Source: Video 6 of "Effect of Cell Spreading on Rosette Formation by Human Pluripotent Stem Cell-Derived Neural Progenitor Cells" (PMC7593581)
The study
The authors turn human pluripotent stem cells into a polarized monolayer of neural progenitor cells over 10 days, cut it with a roller tool into small, evenly sized colonies, re-plate these on Geltrex, and study rosettes (cells arranged radially around a central apical lumen) and the role of the actomyosin network in them.

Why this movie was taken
It is the drug-treatment movie for Rho-associated kinase (ROCK). Cells are from the 1196a human iPSC line and express PODXL-GFP (green), which marks the apical membrane. 10 μM Y-27632 (ROCK inhibitor) was added, and imaging started, 2 h after roller-dissociation. Left: GFP alone. Right: the same field, GFP over a transmitted-light image. The printed clock runs from 00:00 to 13:00 (read as h:min), 27 frames, so about 30 min apart. Scale bar 100 µm. White arrows appear in the last frame; the caption does not explain them. No untreated control is shown in this file.

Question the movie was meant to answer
When ROCK is inhibited, what happens over time to the shape and area of the colonies and to the distribution of the apical PODXL-GFP signal?

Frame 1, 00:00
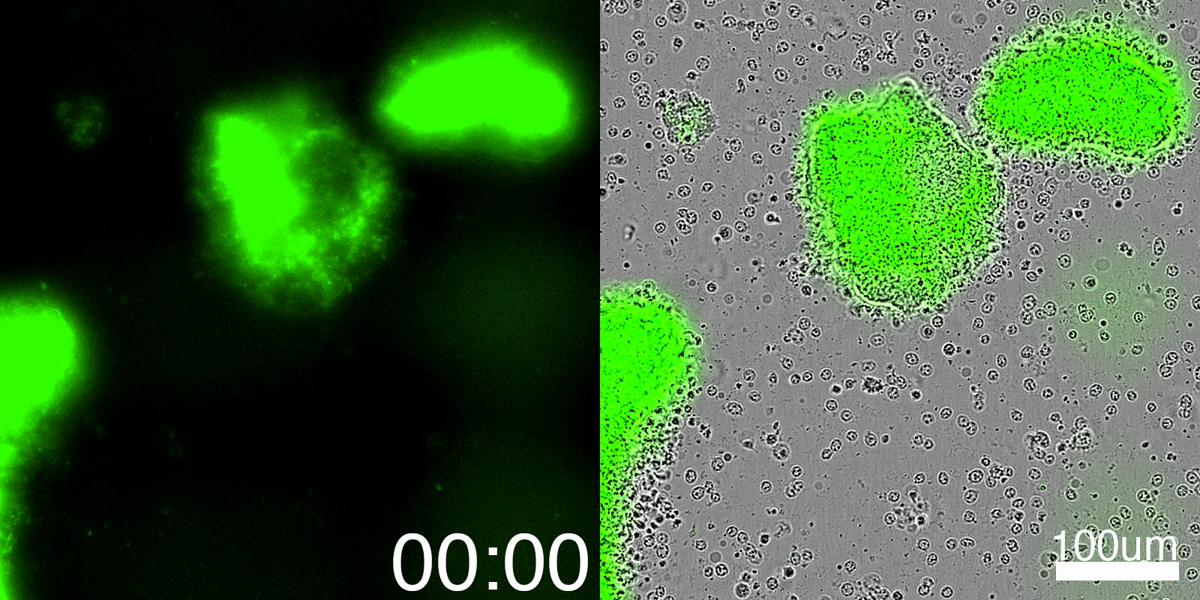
These colonies are pieces of a neural progenitor epithelium, cut from a flat sheet two hours ago and now settling on Geltrex. In such an epithelium each cell has a basal side that grips matrix and an apical side, marked here by PODXL-GFP, ringed by junctions tied to an actomyosin belt. ROCK normally keeps that belt under tension by phosphorylating myosin light chain directly and inhibiting its phosphatase. In chick neural plate, Y-27632 relaxes this tension and enlarges the cells' apical areas (PMC6361208); here the same tension could gather the apical surfaces around a rosette lumen. Y-27632 has just been added, so the movie asks whether colonies can stay compact and focus their apical membrane without that pull.

At this moment the fragments are still thick and compact, with rounded, fairly sharp borders. Only the left colony already has a fringe of cells along its lower side, so some outgrowth began before the drug could act. PODXL is abundant, but no central lumen is resolved. In the middle colony it fills a dense slab on one side and breaks into patches and puncta around a dimmer area on the other, probably because the cut sheet is folded or tilted. The slab and both neighbouring colonies are saturated, so the apical layout inside them cannot be read. Small round cells and debris, probably shed during cutting, lie between the colonies.

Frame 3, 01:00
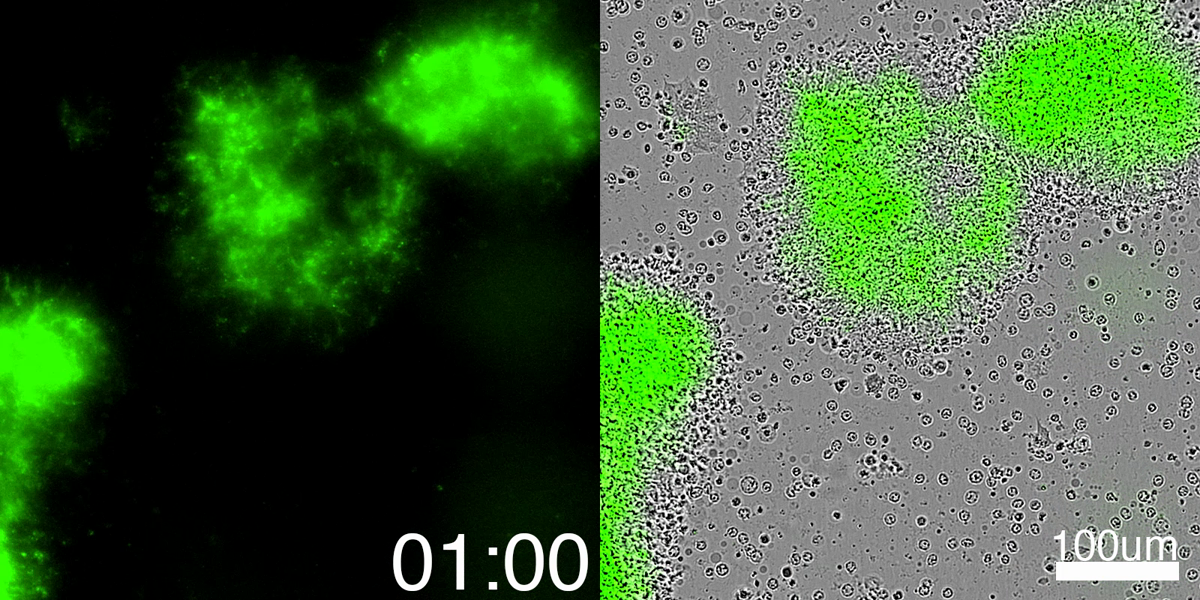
The colonies are relaxing and spreading over the Geltrex within the first hour, too fast for growth by division. The middle colony widens from roughly 170 to 240 µm, and its sharp border gives way to a ragged fringe of cells. The two neighbours also broaden, and the small clump nearby flattens, so tissue covers about 1.7 times its starting area in this field. Freshly plated fragments spread as they attach, but an untreated piece filmed on the same schedule (Supplementary Movie 2) gains only about a fifth in this hour and keeps a sharp border on most sides. Y-27632 therefore probably speeds spreading, although that piece is thicker and only one field of each is shown. Less myosin II tension would hold the pieces less compact, while Rac- and Arp2/3-driven protrusion can pull the edge cells outward.

PODXL disperses with the cells. The dense slab splits into two bright lobes by 00:30 and into patches by 01:00, when puncta also reach into the fringe, with no focus toward a lumen. Its dimming probably reflects a thinner, unfolding sheet with less stacked membrane, rather than PODXL loss, though bleaching could contribute. The dim area persists, encircled by patchy signal.

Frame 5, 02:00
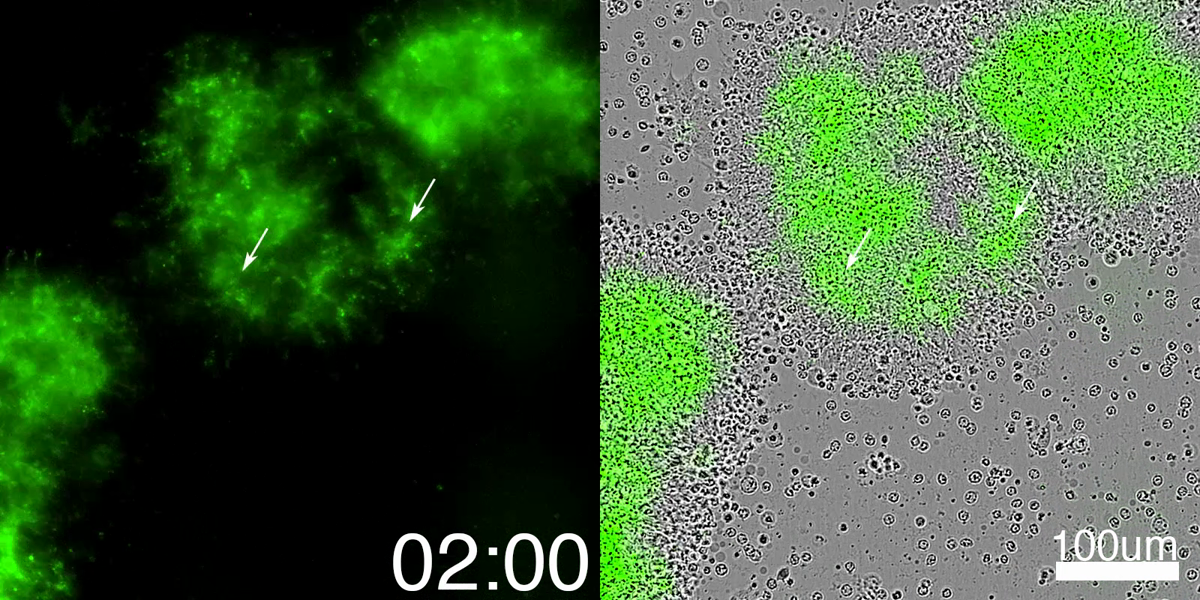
The colonies keep spreading, and a border of cells with little PODXL now surrounds the concentrated apical membrane. In transmitted light the middle colony's lower fringe moves roughly 20 µm outward in this hour, about half the advance of the hour before, while the main PODXL signal shifts about 10 µm. The PODXL-poor border, which had mostly formed by 01:00, is now roughly 60 µm wide there. These edge cells probably crawl as thin, protrusive cells while most apical membrane stays with the interior cells. Fringes of neighbouring colonies have begun to meet.

Inside the middle colony, PODXL separates into patches and puncta around widening dim lanes, as expected if a relaxing sheet stretches apart without gathering its apices. The left neighbour's saturated mass dims into a mottled layer, so it too is probably thinning. Fine PODXL-bearing strands radiate from its edge; they may be protrusions or trailing membrane that low contractility fails to retract.

Arrows, present from 01:30, point to local patches in the middle colony. These could be small apical foci, but none yet shows a clear lumen.

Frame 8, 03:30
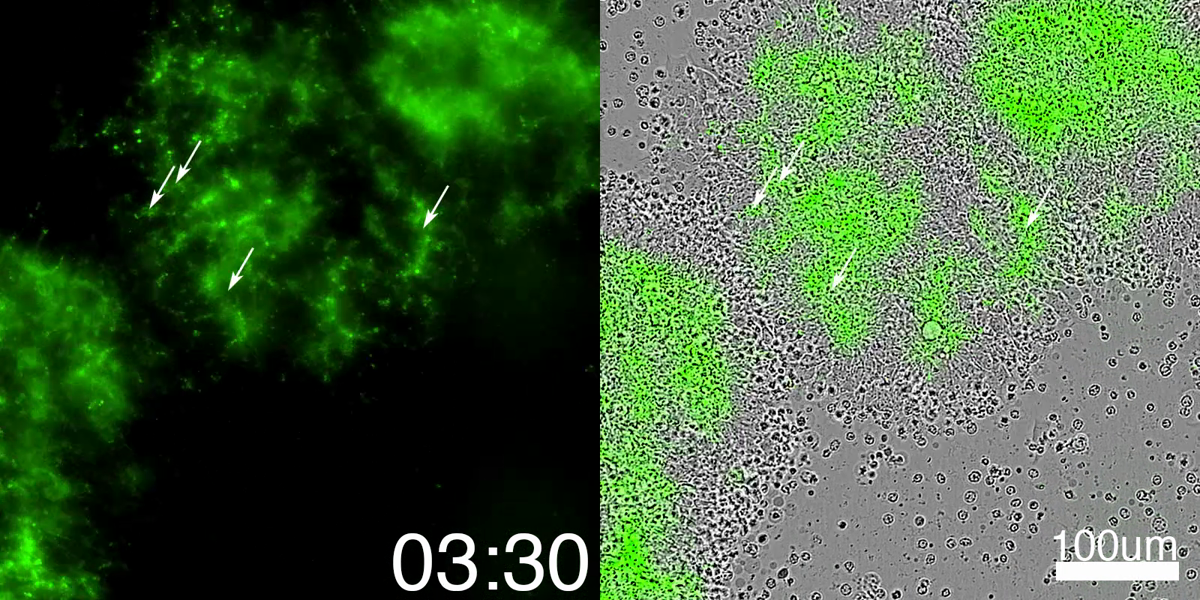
The middle colony's apical surface is breaking into islands while its cells remain one sheet. PODXL now lies in an upper, a central, a lower and a right-hand group, and transmitted light shows the dim lanes between them packed with cells. The sheet is therefore not tearing. Cells in the lanes probably expose little PODXL, or have flattened enough to dilute it. Low junctional tension would leave nothing to pull the islands together. An untreated piece at the same clock time (Supplementary Movie 2) is still a continuous, saturated block, so this breakup comes early.

At a finer scale, PODXL sharpens into beads and short streaks, clearest along the left fringe and at the right-hand arrow, where a diffuse patch has become an elongated streak. Cells or small groups may be keeping local apical membrane without a shared lumen, though endocytic vesicles or sharper focus in thinner tissue could look similar. The newly added arrows mark such small foci.

After its fast first hour, the lower fringe keeps a steady pace, gaining almost 30 µm in 90 minutes, or just under 20 µm per hour. The left neighbour still thins and broadens toward the middle colony, and faint dim pockets appear in the dense PODXL of the upper-right colony.

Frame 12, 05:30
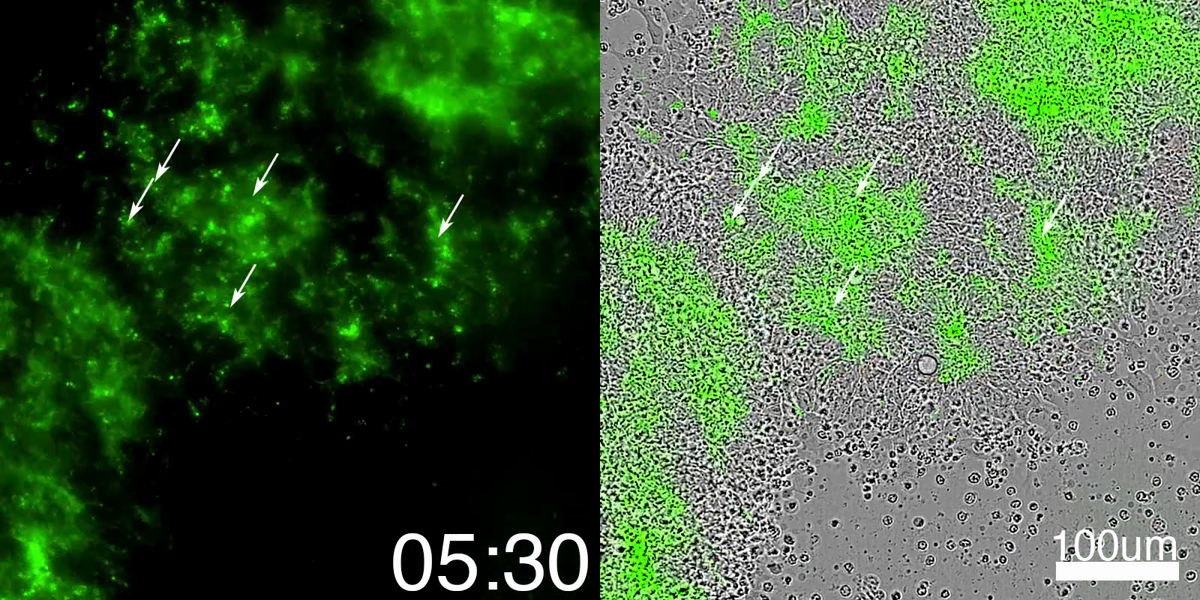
The middle colony's apical membrane keeps subdividing, and a few remnants now condense locally instead of joining a common centre. Between the upper and central islands a loose PODXL patch tightens into a compact cluster of puncta. The lower-right island draws into a smaller, brighter clump, and patches in the central island merge into a bright focus roughly 20 µm from the tip of the new arrow, which marks a fainter part of the same island. Other remnants loosen or shrink: the lower arrowed island scatters into beads, and the right-hand streak shortens from about 70 to 55 µm but stays in one piece. Small groups of cells can thus still gather PODXL, perhaps through residual myosin activity (driven by MLCK or MRCK) or through adhesion and vesicle trafficking, but no lumen is resolved.

Cells in the widening PODXL-poor lanes look more stretched and fibrous, which favours flattening over tearing. At the lower and right borders, thin elongated cells extend beyond the colony, advancing the lower fringe about 30 µm in two hours. The left neighbour's PODXL also becomes more mottled and spreads toward the middle colony, so it is following the same course later, probably because it began thicker. The dim pockets in the upper-right colony are now distinct, so its apical signal is no longer uniform either.

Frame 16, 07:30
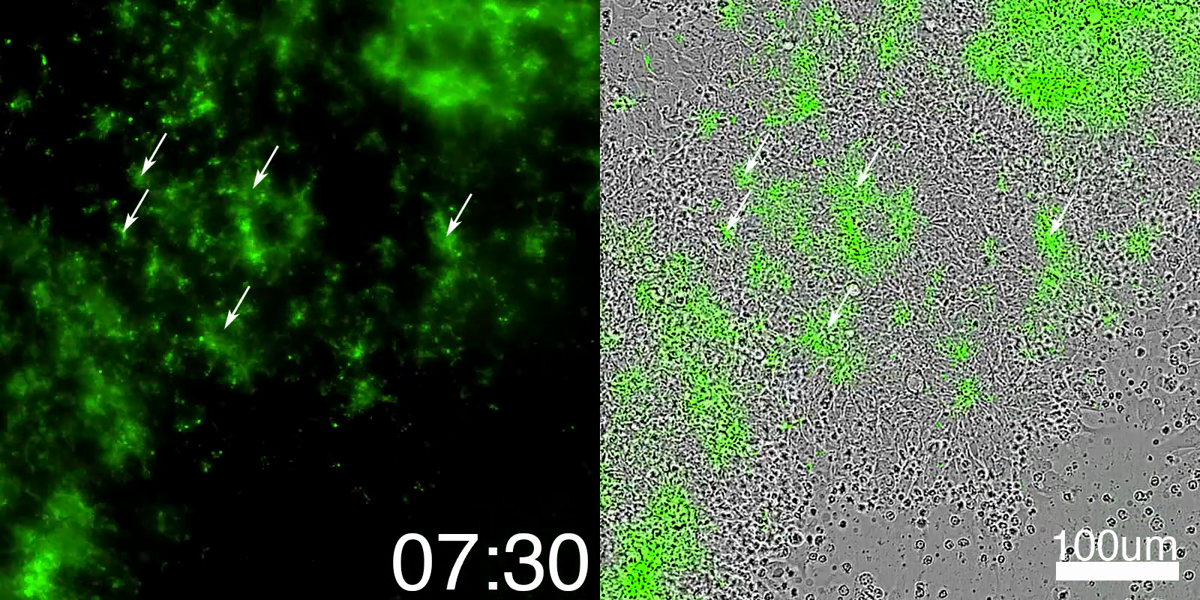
The middle colony's largest apical island is now opening from within. By 06:00 a dim centre appears beside its brightest focus, and by 07:30 PODXL forms a ragged ring about 55 µm across. It could be mistaken for a rosette lumen, but the ring widened out of a spreading patch, its wall is diffuse and uneven, and transmitted light shows no clear cavity or radial cell arrangement. Local thinning or loss of PODXL-rich apices is therefore more likely.

The lower-right focus noted at 05:30 did not last: it splits, one part briefly becomes star-shaped with fine PODXL-bearing arms near 07:00, then dims. Neighbouring cells probably pull their apical membrane together, but low contractility may fail to stabilise the focus. The right-hand streak first lengthens again, then divides by 07:30 into a bright arrowed part and a looser tail.

Elongated cells still stream outward at the lower border, covering several tens of micrometres more matrix. The left neighbour's PODXL breaks into separate patches. The upper-right colony is still the densest, probably because it is thicker, but the dim pockets in its PODXL have deepened.

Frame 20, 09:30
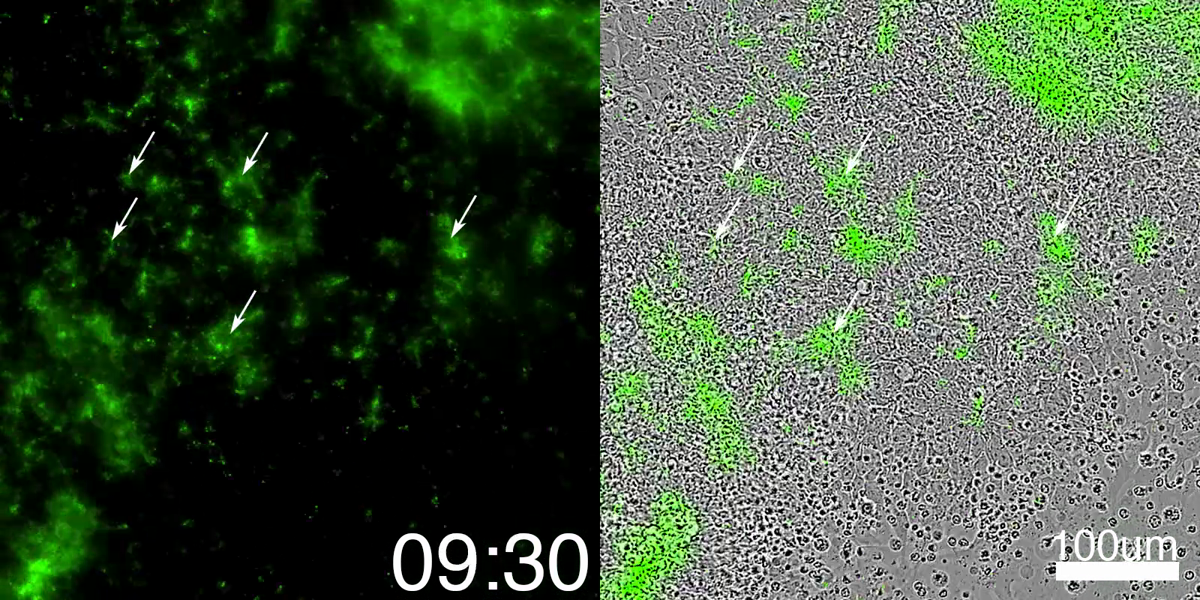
The middle colony is still stretching, and its apical ring has broken open, which supports the earlier reading that it was not a rosette lumen. By 08:30 the ring's upper part separates from the brightest focus. It becomes its own roughly 30 µm cluster, leaving the focus and right wall as an open hook that persists to 09:30. With ROCK inhibited, the cells probably lack a continuous contractile belt to close such a gap, while local adhesion or residual myosin can still hold individual clusters together.

Most of the arrowed foci drift apart by about 10 µm or more in two hours, as expected if the cells beneath are still spreading. The two left foci shrink to a few puncta, the lower patch persists in two parts, and the star-shaped remnant disperses.

Cells now cover much of the bare matrix at the lower right, and the colonies form an almost continuous layer. The left neighbour's PODXL separates into islands with clearer gaps, following the middle colony's course. The upper-right colony keeps the densest signal, but one of its dim pockets has become a clear hole, so it is opening up as well.

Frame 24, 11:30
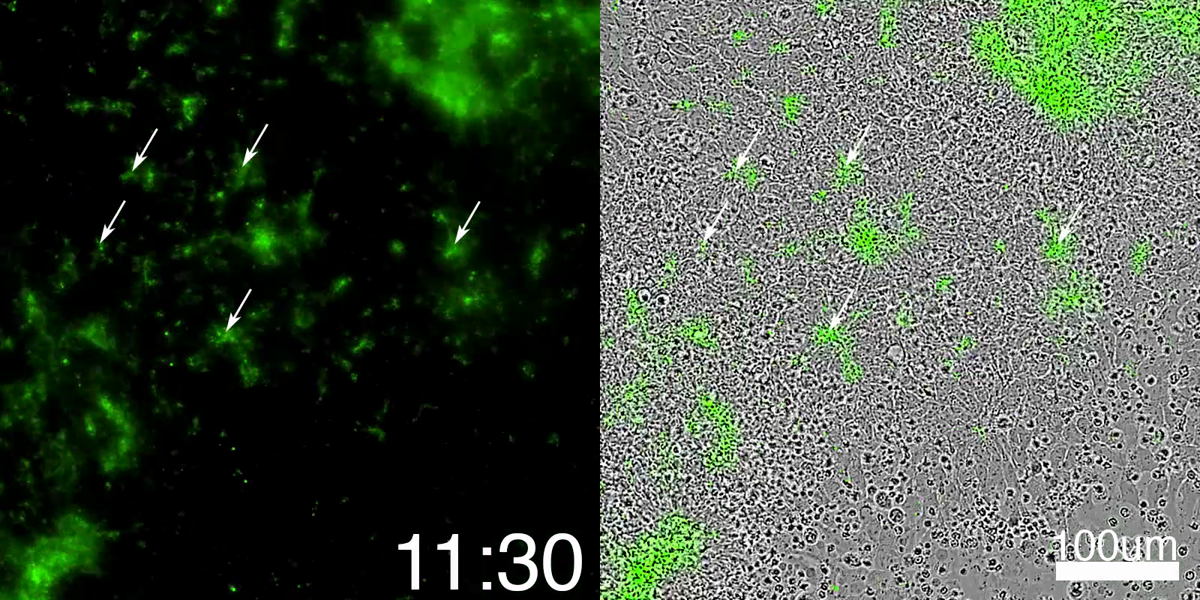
The remaining thick tissue keeps opening, while the middle colony's apical remnants shrink into small, separate foci. In the upper-right colony, the holes that had been forming in its PODXL deepen and a bright clump stands out beside them, so it is following the breakup its neighbours went through earlier; greater thickness could explain the delay. The left neighbour's islands dwindle, and one clears on one side to leave a crescent, again without a visible cavity or radial cell arrangement.

In the middle colony, the hook's right wall fades and its base rounds into a diffuse cluster. The lower arrowed patch contracts to a small star with short arms, and the right-hand patch resolves into two clusters. Residual myosin activity may still gather apical membrane over a few cells, but not across the sheet. The two left foci separate by another 10 µm or so, while most other distances between arrowed foci change by less, so stretching has slowed. The overall PODXL decline could reflect flattening, internalisation or bleaching.

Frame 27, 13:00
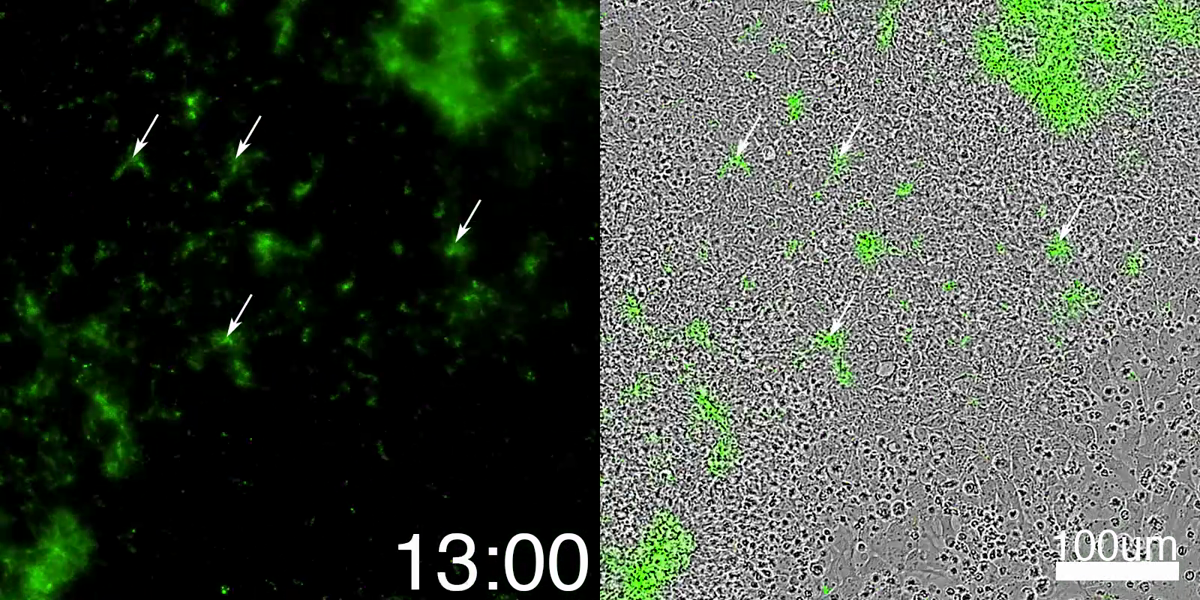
The middle colony is left with several small apical foci instead of one shared apical surface, and its upper part is still stretching. Its two upper arrowed foci move about 10 µm away from the central cluster in 90 minutes, while the central, right-hand and lower foci hold their spacing to within a few micrometres. The upper-left focus sharpens from a loose patch into a branched streak about 25 µm across, and the central cluster compacts as its side patches shrink or detach. The branching could be apical membrane drawn together where a few cells meet, showing that local apical organisation survives ROCK inhibition, but no lumen or radial cell arrangement is resolved. The faintest left focus loses its distinct signal by 12:00, so not every remnant is maintained.

The left neighbour's crescent becomes an irregular band that only partly encloses a dim gap, and holes in the upper-right colony widen as it continues the same breakup.

Over 13 hours, the colonies spread and merged while PODXL fragmented. An untreated piece (Supplementary Movie 2) also spreads and fragments, but later, and it keeps several larger, brighter PODXL foci, up to 70–95 µm long against 15–30 µm in this colony. ROCK activity therefore probably slows spreading and helps hold apical membrane in larger groups, although one field of each, of unequal thickness, cannot prove it.

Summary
The colonies are cut pieces of neural progenitor epithelium. ROCK normally activates myosin II, whose tension on apical junctions could keep a piece compact and gather its apical membrane around a lumen. When Y-27632 was added (00:00), the pieces were thick and mostly sharply bordered. By 01:00–02:00 they had flattened, and PODXL-poor edge cells had advanced over the Geltrex ahead of the apical signal. After a fast first hour (about 40 µm), the middle colony's lower edge advanced at just under 20 µm per hour until 07:30, and by 09:30 the colonies had merged into a nearly continuous layer.

The middle colony's apical membrane broke into islands by 03:30, while cells still filled the lanes between them. The islands kept subdividing. One opened into a ragged ring near 07:30 that broke by 08:30–09:30, so it was probably not a lumen. By 13:00 small foci remained, some branched. The left colony followed the same course later, and the upper-right one went slowest, with dim pockets from 03:30–05:30 that became clear holes by 09:30. Low contractility probably let cells spread early without uniting their apices.

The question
The colonies lose their compact, rounded shape and spread, and their shared apical signal disperses. The middle colony widens from about 170 to 240 µm in the first hour, and tissue in the field covers about 1.7 times its starting area by 01:00 and 2.2 times by 02:00. Final colony area cannot be measured because colonies merge and leave the field. The middle colony's PODXL goes from a dense slab (00:00) to islands (03:30–05:30), then to scattered foci (09:30–13:00), without a resolved central lumen.

This file has no untreated control, but the paper's Supplementary Movie 2 shows an untreated piece on the same clock. It grows only about 1.2-fold by 01:00 and 1.35-fold by 02:00, stays a dense block to 03:30, and breaks up mainly between 05:30 and 08:30. It too ends spread out, with bright PODXL area down to about 30% of the start, as here. Spreading, fragmentation and dimming are thus not specific to the drug; the difference is that they come about three hours or more earlier, and that the remaining foci are smaller (15–30 µm in the middle colony, against up to 70–95 µm untreated). A colony given LPA, which activates Rho, stays compact longest (Supplementary Movie 7), which fits. With one field each and a thicker untreated piece, this supports a drug effect on timing and focus size but does not prove it.

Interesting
First, some PODXL patches condense despite the inhibitor (05:30), and several end as star-shaped or branched foci (11:30–13:00). A few neighbouring cells may still gather apical membrane through residual myosin, adhesion or trafficking. ROCK also controls actin turnover, and in mouse spinal closure ROCK inhibition was more harmful than blocking myosin (PMC4510849), so lost myosin tension may not be the whole effect. I am confident of the condensation, but not of its cause. ZO-1 and phospho-myosin staining, plus blebbistatin or MRCK inhibition, would test this.

Second, apical breakup is staggered: the middle colony fragments by 03:30, while the upper-right one opens slowly from 03:30–05:30 and still holds dense signal at 13:00. Thicker tissue may resist or delay flattening, and the untreated piece was thick too, so thickness could also explain part of its delay. Saturation early on and out-of-focus signal make this only moderately likely. Confocal stacks of treated and untreated colonies of matched size and thickness would test it.

Third, cells at the fringe (02:00) and in the lanes (03:30–05:30) show little PODXL. They may have diluted their apical membrane by flattening, internalised PODXL or lost polarity. The pattern is clear, the mechanism uncertain. Mosaic membrane labelling, surface versus total PODXL staining, and ZO-1 and progenitor markers would separate these.

